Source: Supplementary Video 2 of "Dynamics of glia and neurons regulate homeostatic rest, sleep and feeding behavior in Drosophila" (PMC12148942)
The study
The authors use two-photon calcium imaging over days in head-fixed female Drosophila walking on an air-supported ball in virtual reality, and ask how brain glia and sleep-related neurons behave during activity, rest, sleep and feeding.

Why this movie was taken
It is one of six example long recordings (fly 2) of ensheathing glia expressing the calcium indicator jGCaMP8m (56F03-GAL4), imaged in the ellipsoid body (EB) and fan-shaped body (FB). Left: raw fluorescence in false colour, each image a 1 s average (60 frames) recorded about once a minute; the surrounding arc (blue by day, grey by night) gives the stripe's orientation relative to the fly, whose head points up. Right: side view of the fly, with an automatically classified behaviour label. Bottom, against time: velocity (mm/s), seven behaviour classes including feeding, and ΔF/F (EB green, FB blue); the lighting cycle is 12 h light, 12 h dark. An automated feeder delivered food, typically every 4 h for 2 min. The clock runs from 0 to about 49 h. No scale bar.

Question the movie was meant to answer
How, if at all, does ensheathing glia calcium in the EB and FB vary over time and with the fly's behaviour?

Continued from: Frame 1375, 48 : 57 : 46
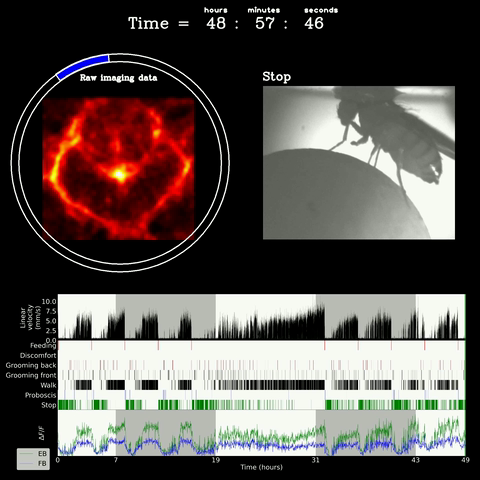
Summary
Ensheathing glia line the EB and FB, and over 49 h their calcium cycled slowly with the fly's feeding and activity. It sank to its floor soon after the first meal, rose with walking from about 2 h, and stayed high until food near 4 h, when walking stopped and calcium fell within an hour. This cycle repeated around meals near 8, 12 and 16 h, in light and darkness, with larger swings in the EB. With no meal between about 16 and 32 h, the fly regained calcium around 19 h and then walked almost continuously, probably from hunger, while EB calcium drifted slightly down, then rose. The meal near 32 h brought a steep fall, and the roughly four-hour cycles resumed until the final post-meal rest. Turns left no mark; some pauses for stopping or grooming came with dips of about 10% or less, others with none. Glial calcium therefore probably follows mainly a slow arousal, metabolic or nutritional state, which meals and rest lower, with at most a small faster component tied to activity.

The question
The movie answers this partly. It clearly shows that calcium varies over tens of minutes to hours in both regions, high during sustained activity and low in post-meal rest. The full-length traces are the main evidence; brighter sheath and midline patch at 10:51:32 and 21:47:01 than at 32:39:58 support them. Light is not required, since whole cycles ran in darkness. A meal is not required for every fall: EB calcium dropped to about half its peak between 43 and 43.7 h as walking lapsed, then partly rebounded before the 44 h meal. For the deep post-meal troughs, satiety and inactivity remain unseparated. Sleep was not tested by arousal, fast transients between minute-spaced samples would be missed, and this is one fly.

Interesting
EB calcium drifted down between about 22 and 27 h while walking grew more continuous and faster. Glial uptake and clearance may adapt, or fasting may dampen the signal. I am fairly confident of the drift, not its cause. Enforced walking in fed and fasted flies, with a calcium-insensitive reference fluorophore, would test this.

EB calcium seemed to recover before sustained walking resumed (5:24:51, 37:58:42), though short bouts had already begun. Yet the signal dipped when walking paused at 10:55 and returned with it. The glia may register returning hunger or arousal as well as movement, or recover during sleep. I am moderately sure of the early recovery, less of the dip; continuous recordings aligned to walking onset and offset, with hunger-sensing neurons imaged alongside, would help.

Some proboscis marks fall in post-meal stops, notably half an hour or more after the 12 h meal and soon after the 40 h one. In other work, rhythmic proboscis extensions mark a distinct sleep stage and have been linked to waste clearance (PMC10881036); digestion or residual feeding could also explain them. My confidence is low. Scoring extensions with arousal tests, and blocking them while imaging glia, would distinguish these.

